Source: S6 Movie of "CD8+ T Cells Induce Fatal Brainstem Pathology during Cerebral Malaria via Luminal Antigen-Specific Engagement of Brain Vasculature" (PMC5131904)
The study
The authors infect mice with Plasmodium berghei ANKA (PbA), a model of cerebral malaria, and use two-photon microscopy through a thinned skull window to film immune cells and blood vessels in the living, anaesthetised brain.

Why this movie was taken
It is part of the basic description of parasite-specific CD8+ T cells at the brain vasculature, in a symptomatic mouse on day 6 after infection. According to the related figure, wild-type mice received 10,000 naive mCerulean+ OT-I T cells (which recognise an ovalbumin peptide), then PbA expressing OVA and mCherry. Green (label "CTLs"): these T cells. Red (label "Blood Vessels"): Evans blue, a dye injected into the bloodstream. Parasites are not labelled as a separate colour. One panel, a 3D reconstruction over time, shown in two successive parts after a title card: Part 1 with vessels only, Part 2 the same recording with T cells added. The printed clock (hrs:min) runs from 00:00 to 00:45; frame interval not stated. Scale bar 30 µm.

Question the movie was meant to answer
How does the dye signal in and around the vessels behave over time, and where are the T cells and how do they move relative to it?

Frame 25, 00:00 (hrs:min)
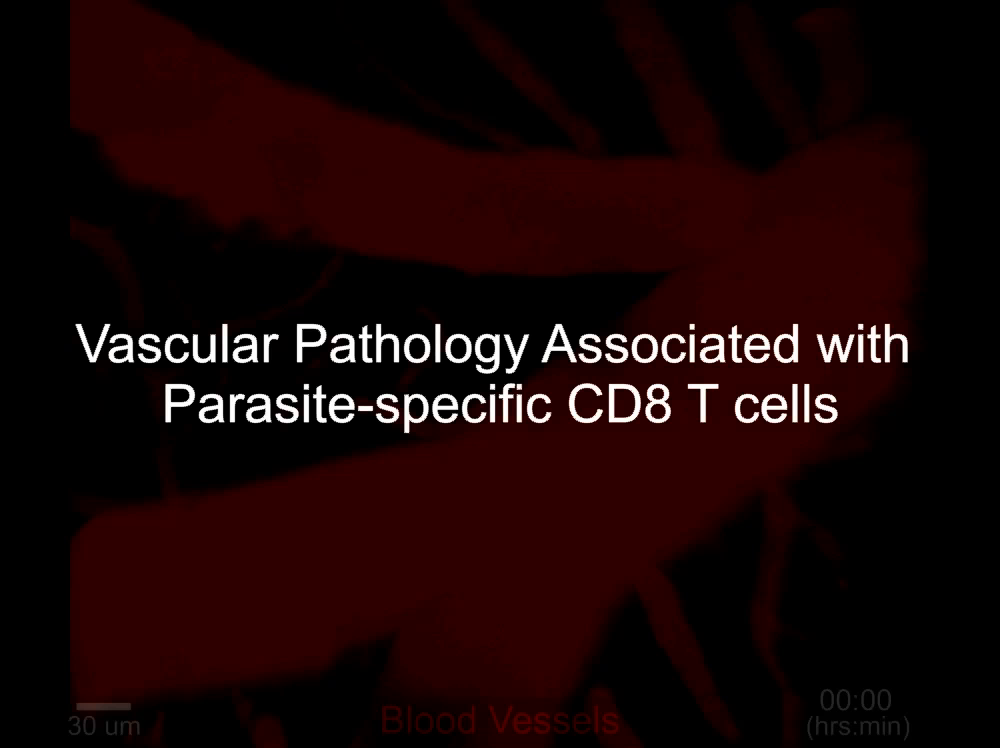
The system is the blood-brain interface at the surface of a living mouse brain, on day 6 of PbA infection with neurological symptoms already present. Two broad vessels, roughly 60-100 µm across, join at one side, a third broad vessel appears to join the lower trunk from below, and much thinner branches run beside or into them. Their size and convergence suggest pial veins draining the cortex, though flow direction is not visible.

Evans blue binds plasma albumin, so it marks the lumen. Healthy brain endothelium, sealed by tight junctions and with little vesicular transport, largely keeps albumin in the blood; dye spreading outside the walls would report barrier failure. In this model, other work shows that parasite-specific CD8+ T cells cause the pathology, probably by recognising parasite peptide that brain endothelial cells cross-present on MHC class I [PMC4457820]. The OT-I cells, responding to OVA made by the parasite, let that population be followed, but this part shows vessels only, so their positions are still unknown.

At the start, the dye fills continuous vessels and the tissue between them is mostly dark, so no widespread leak is evident. One stretch of the upper large vessel has a ragged border, possibly early local leakage or small overlapping vessels. The title fade dims the image, so faint extravasated dye could be missed.

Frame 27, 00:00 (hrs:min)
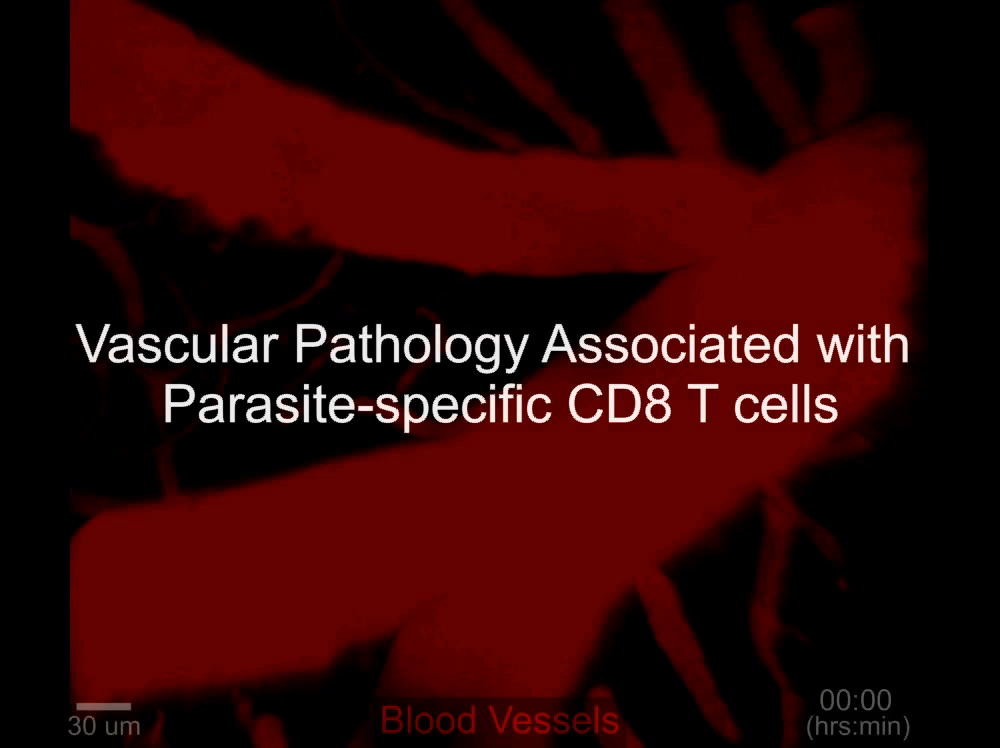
The vessels have not changed, because the clock still reads 00:00. The Evans blue signal rises everywhere together as the title fades, so it reports neither more dye entering the blood nor a leak.

The clearer view does strengthen the baseline. Tissue between the vessels stays dark while even thin branches, some only about 10 µm wide, now show dye. At this display setting, the barrier is therefore holding back most of the albumin-bound dye, though a weak diffuse leak could still lie below the visible threshold. The ragged stretch along the upper large vessel keeps the same outline, so it remains a place to watch: only dye spreading outward from it over time would separate leakage from small overlapping vessels.

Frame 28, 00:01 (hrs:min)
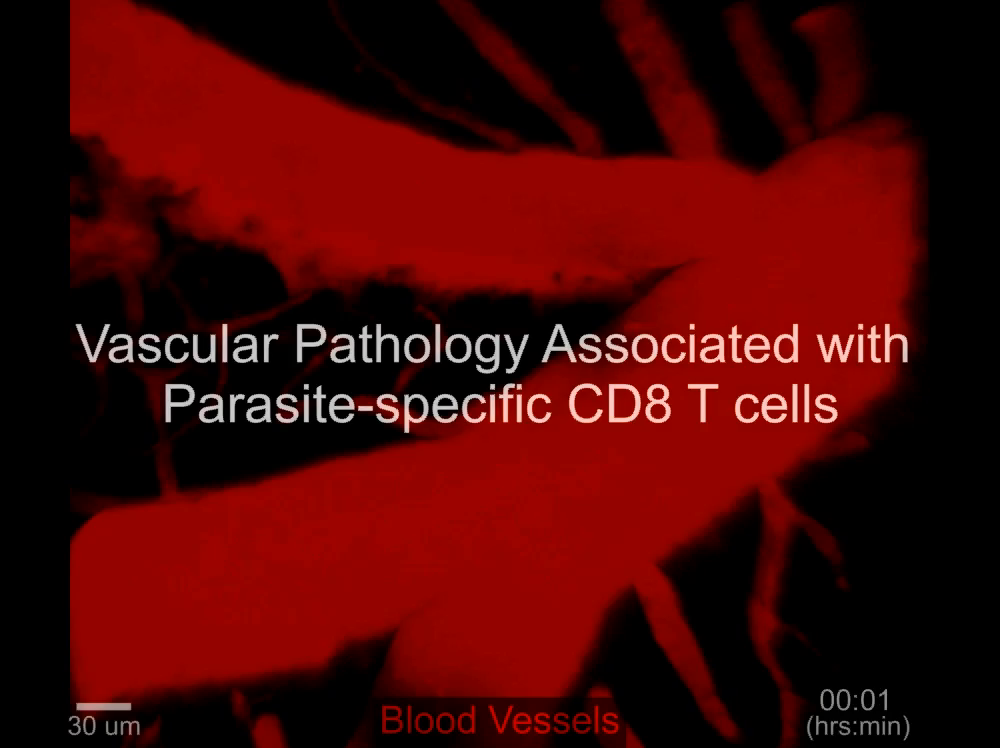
The barrier now appears to fail along one side of the upper large vessel. Within about a minute, Evans blue has passed its lower wall as an uneven band roughly 10-20 µm wide, running from the ragged stretch almost to the vessel junction, with a patchier cloud around the thin vessel near the ragged end. The opposite wall and the lower trunk stay sharp, so the change is local. The fade-in brightens everything, but it cannot explain tissue that was dark becoming nearly as bright as the lumen.

This outward spread favours leakage over the small overlapping vessels I suggested earlier. Vessel widening would probably have kept a smooth edge. The dye is probably entering the perivascular space first; small dark gaps within it may be cells or tissue that exclude it. Diffusion of albumin could cover this distance in a minute. Loosened endothelial junctions are a likely route, but endothelial damage would look similar, and T cells are not yet displayed. However, the band appears along some 200 µm of wall in a single step, so a small depth shift revealing dye that had already escaped is a real alternative, although the capillary pattern below hardly changes.

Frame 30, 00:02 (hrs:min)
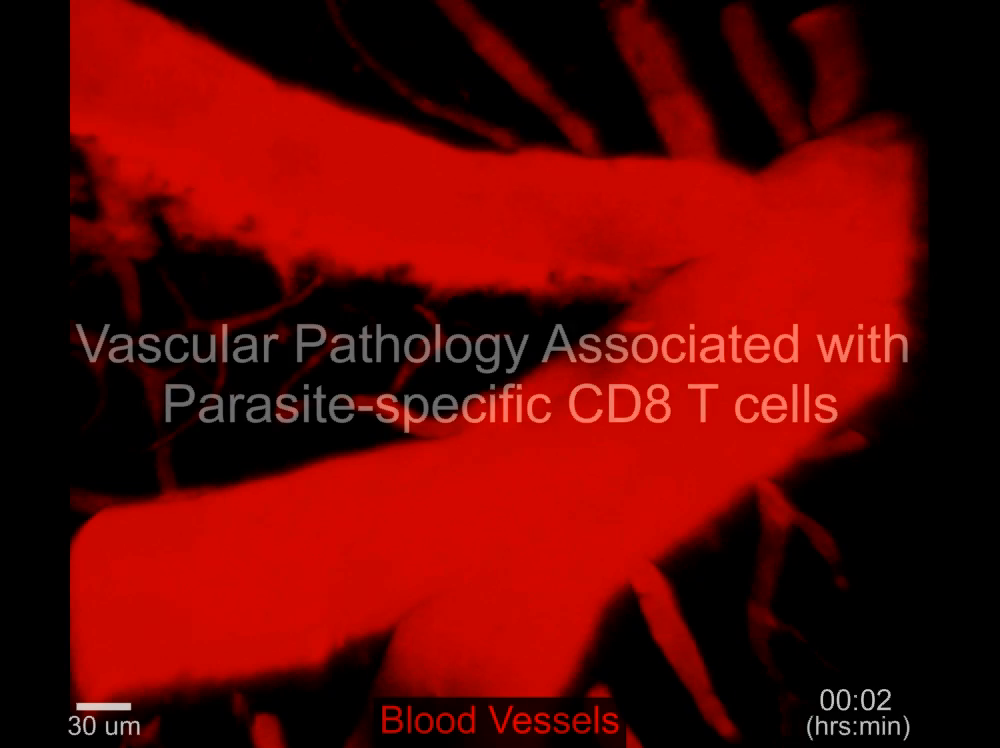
The leak along the upper large vessel has not advanced during this minute. Evans blue still forms an uneven band of the same width on the lower wall, while the patchy cloud near the ragged end has already begun to recede, most clearly where it veils the thin vessel; the fade-in hides this, because everything brightens at once. Thin vessels between the two large ones now stand out with clear edges against dark tissue, so the barrier in this small-vessel network still appears to retain most of the albumin-bound dye. The visible defect remains local to one side of a large vessel.

A band that stops at the same width could mean that the dye is held in a perivascular space, probably by surrounding pial cells and astrocyte endfeet, rather than diffusing freely through the tissue. A sudden appearance followed at once by partial retreat also fits a depth shift that briefly exposed dye already outside the wall, or slow leakage balanced by clearance.

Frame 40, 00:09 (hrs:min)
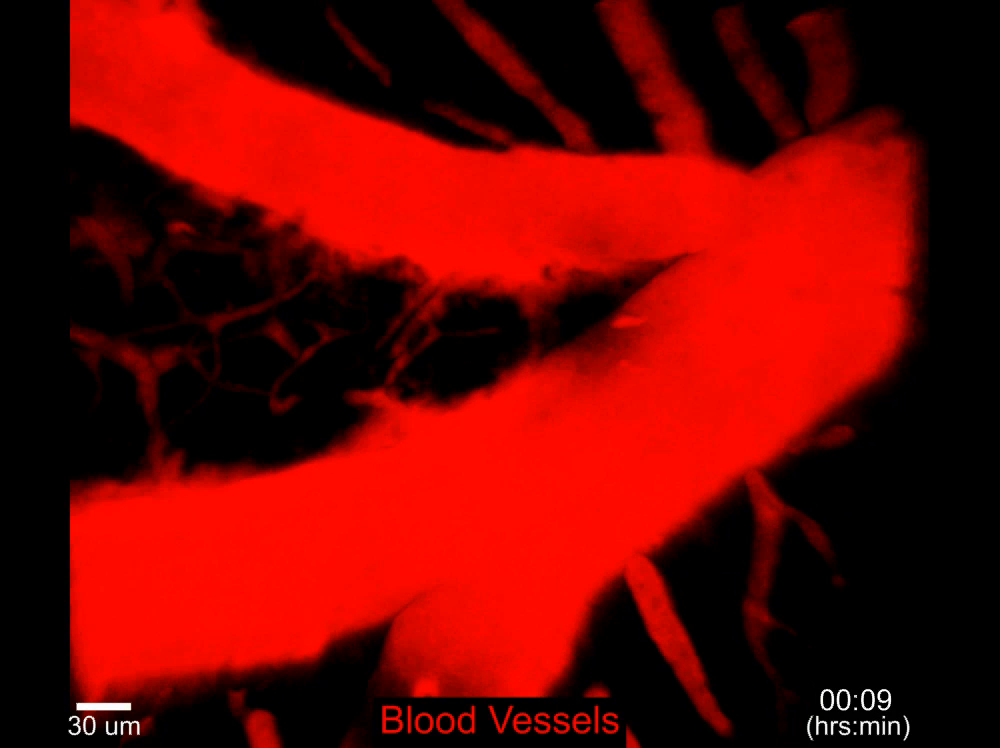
Dye now also appears outside the lower trunk, so barrier failure may involve both large vessels where they face each other. Its wall is smooth at first. From about 00:05 Evans blue gathers where a small branch joins, and by 00:09 it forms a ragged fringe up to roughly 20 µm wide along much of that wall. Streaks also flank a thin vessel between the trunks, as expected if albumin-bound dye is tracking along perivascular space, although newly visible capillaries would look similar.

This gradual build-up favours real escape, probably through loosened or damaged endothelium. Part of the change is probably a depth shift, though, since some thin vessels break up or fade while others appear. That could also explain why dye thins beside the upper vessel's ragged end; clearance is the alternative. My earlier picture of a leak confined to one vessel and held at a fixed width now looks too simple, although the tissue between capillaries remains mostly dark.

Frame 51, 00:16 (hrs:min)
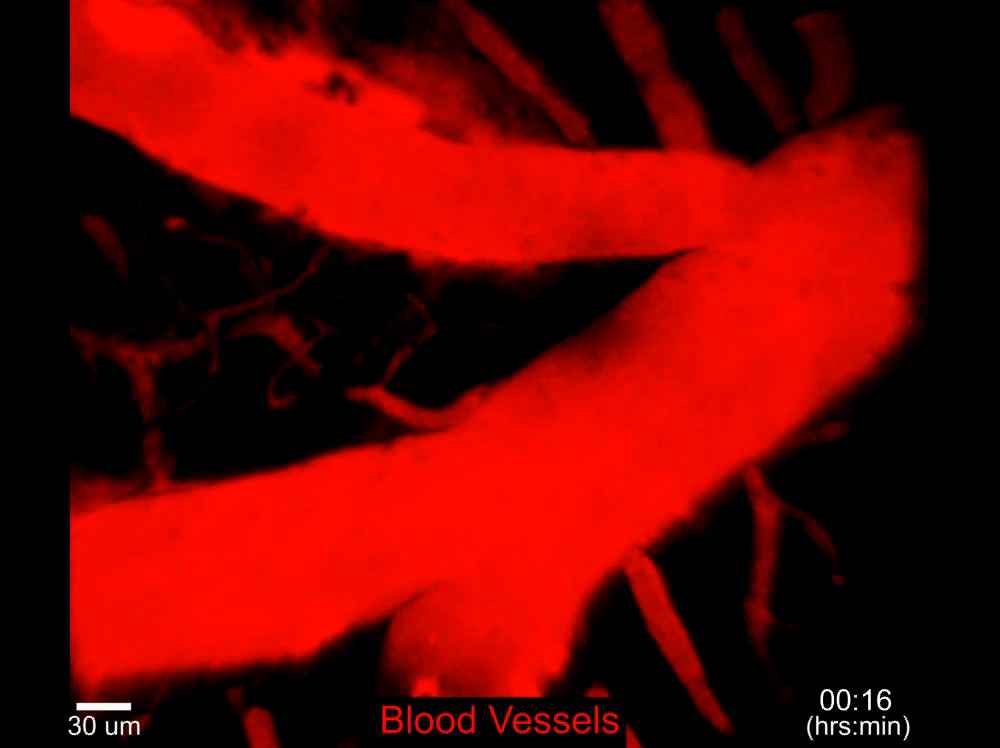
Leakage around the upper large vessel has switched sides. Evans blue beside its lower wall retreats from about 00:11 and is mostly gone by 00:16, and the fringe on the lower trunk clears too, exposing a smooth wall and a clean joining branch. Meanwhile dye emerges across the upper wall, first at the end away from the junction (about 00:11-00:12). By 00:15 it is a ragged cloud reaching toward the junction and surrounding thin vessels, with dark gaps that may be cells excluding dye.

If this is real escape, the barrier is probably opening locally and resealing, as loosened junctions could, while perivascular fluid or uptake by nearby cells removes the albumin-bound dye. Permanent endothelial loss should keep leaking. A local tilt or depth shift is a serious alternative, because thin vessels beside the new cloud slide and vanish, although vessels near the junction hardly change. My earlier picture of dye held in place or building up steadily no longer fits.

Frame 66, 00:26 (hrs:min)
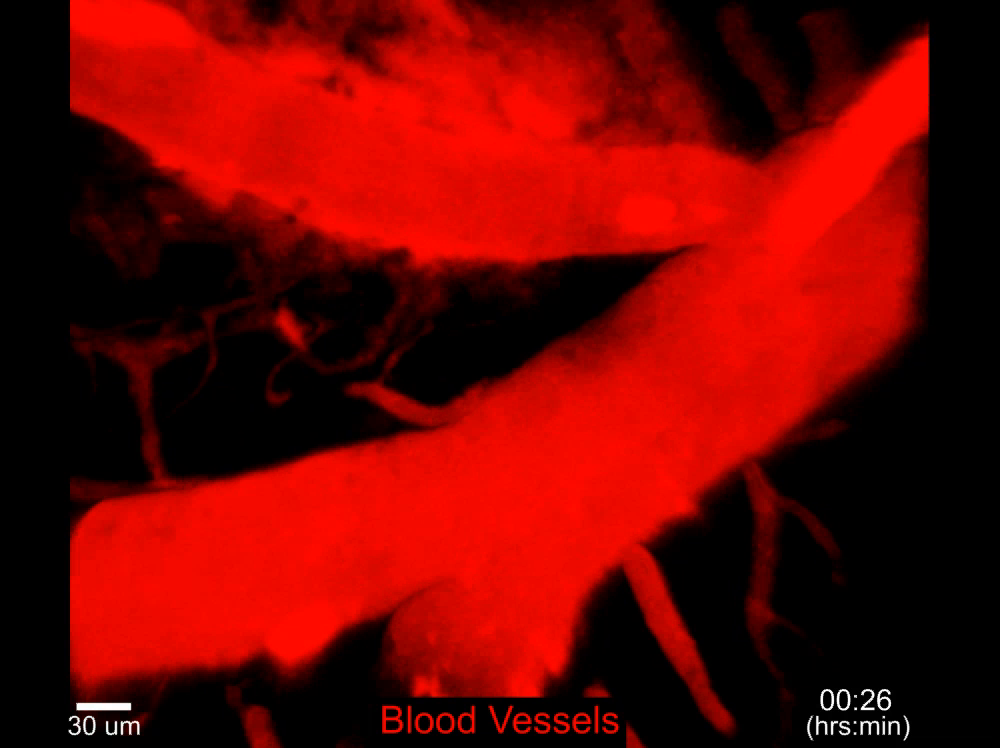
Evans blue is now outside the upper large vessel on both sides. Between 00:16 and 00:20 the upper cloud thickens and extends toward the junction, reaching at least 80 µm from the wall, where the imaged field ends, and veiling branches that were sharp. At 00:23-00:24 a fainter, patchy cloud suddenly returns beneath the lower wall and is already thinning by 00:26. This fits albumin-bound dye escaping and filling perivascular or meningeal space, while tissue beyond the lower trunk stays dark and its branches stay crisp. All lumens brighten together at 00:17 as thin vessels shift, so a small focus change probably adds to the jump there.

A second change probably has another cause. A smooth-edged, brighter band enters at the junction from about 00:19, is continuous by 00:23 and then widens, while a bright oval appears in the upper vessel. Escaping dye would rarely keep such straight edges, so these are more likely overlying vessels, perhaps dural, coming into the imaged volume. Dural vessels are normally leakier than brain vessels, so part of the cloud may be meningeal dye.

The returning dye weakens my idea that the lower wall resealed.

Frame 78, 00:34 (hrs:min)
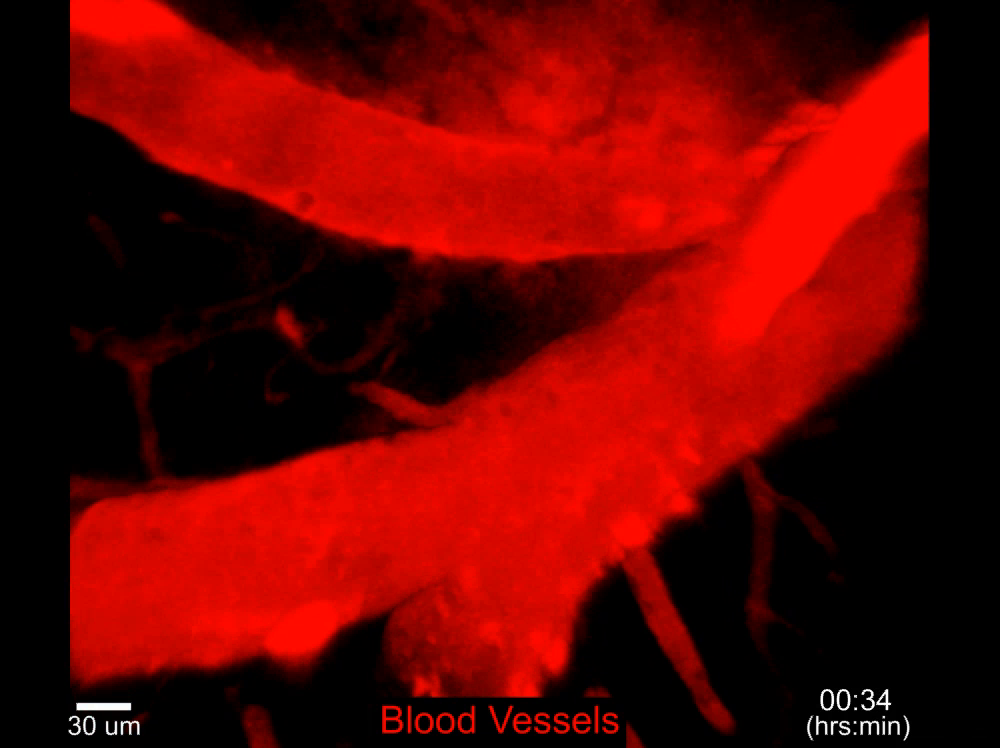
The upper vessel's surroundings change again. Evans blue beneath its lower wall clears by about 00:30, leaving a nearly smooth edge, and the upper cloud thins at the end away from the junction while spreading over the once-dark gap near it. From about 00:29-00:31 a faint haze builds in the wedge where the two large vessels meet. New escape through endothelium near the junction could explain this, with clearance elsewhere.

Meanwhile the bright band lengthens by roughly 40-50 µm over the lower trunk, with a sharpening blunt tip. A vessel cannot grow that fast, so more of an overlying, probably dural, vessel is coming into view and the volume has probably drifted toward the meninges. Yet the band stops lengthening at about 00:32, while the wedge haze keeps thickening and the lumens keep dimming. Continued drift alone therefore explains those two poorly; real escape near the junction and falling plasma dye become more likely. Repeated clearing at the lower wall makes my resealing account doubtful.

A dark spot about 10 µm wide stays put on the upper vessel, probably a dye-excluding cell, adherent or perivascular rather than flowing.

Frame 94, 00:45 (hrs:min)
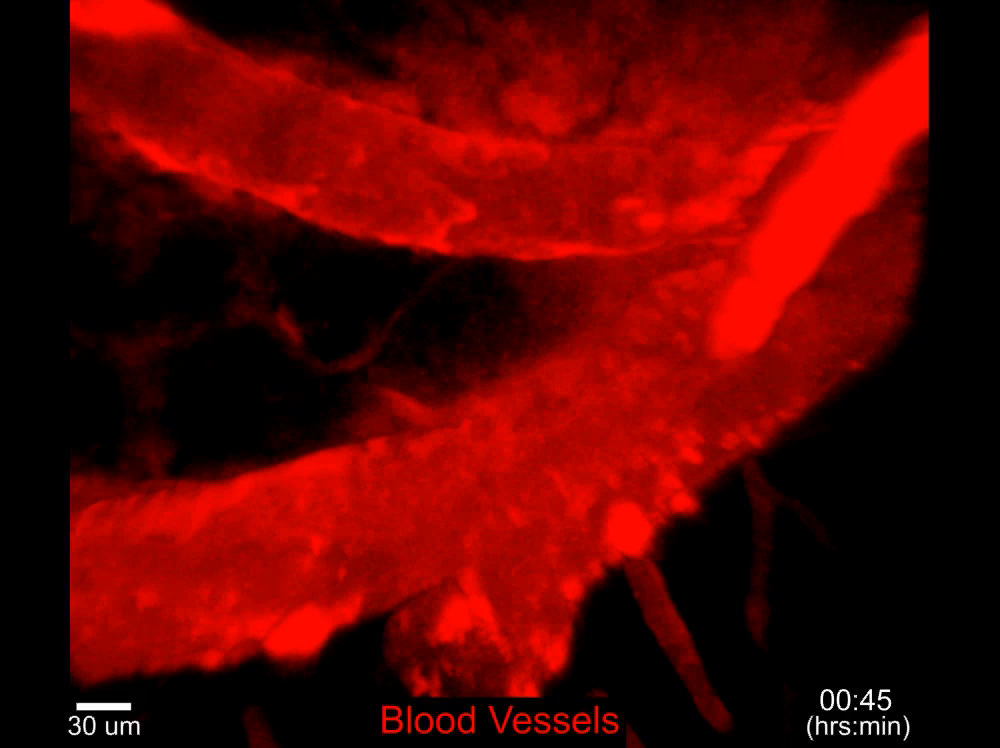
Evans blue now stands out in the large vessels' walls, largely because the lumens keep dimming. The upper lumen loses about a fifth of its displayed brightness between 00:34 and 00:45, continuing a steady fall, while its lower rim stays almost as bright as before; the rim was probably stained already and is being unmasked. Some wall features do gain dye: a V-shaped edge across the upper vessel's surface brightens from about 00:38. Spots roughly 10 µm wide, already visible on the lower trunk by the early 00:30s, become more numerous and distinct, many along its margin. The dye is probably being held in the wall or perivascular sheath, or taken up by macrophages there; damaged cells would also stain.

Haze in the wedge between the large vessels jumps at about 00:39, in the same minute that dye reappears along the upper vessel's lower wall and the capillaries blur. It peaks at about 00:41, then clears from much of the wedge but lingers near the junction. So many places changing at once suggests that a local depth shift contributes, as well as any real leakage and clearance. Vessel outlines and the overlying band barely move, however, so a broad shift explains the dimming poorly and falling plasma dye probably contributes. The band stays saturated, which could hide such a fall in it.

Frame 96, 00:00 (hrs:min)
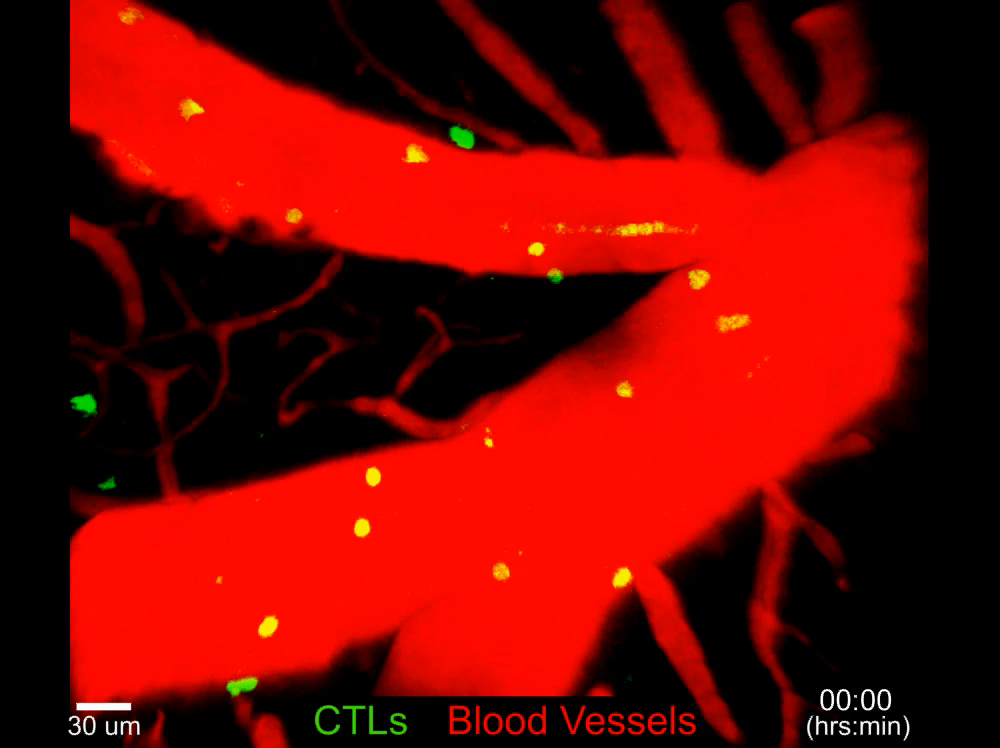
The recording has restarted at 00:00, so the cleared tissue and refilled lumens are not recovery. What is new is the parasite-specific CD8+ T cells: at the start, most of the 15-20 OT-I cells overlap the large vessels and few lie among the capillaries. Most are compact and about 8-10 µm wide, as expected for T cells held on venous endothelium, although this projection cannot separate luminal cells from those outside the wall. Several sit at vessel margins, and four or so lie clear of the large lumens, possibly perivascular or in thin vessels. A streak of roughly 85 µm along the upper vessel's axis is probably one cell carried or rolling along while the stack was scanned.

T cells are thus present before extensive dye escape, but they do not crowd the ragged stretch. At full brightness the upper vessel's lower wall is smooth nearer the junction, so the title fade was not hiding the band seen there at 00:01; a depth shift remains possible.

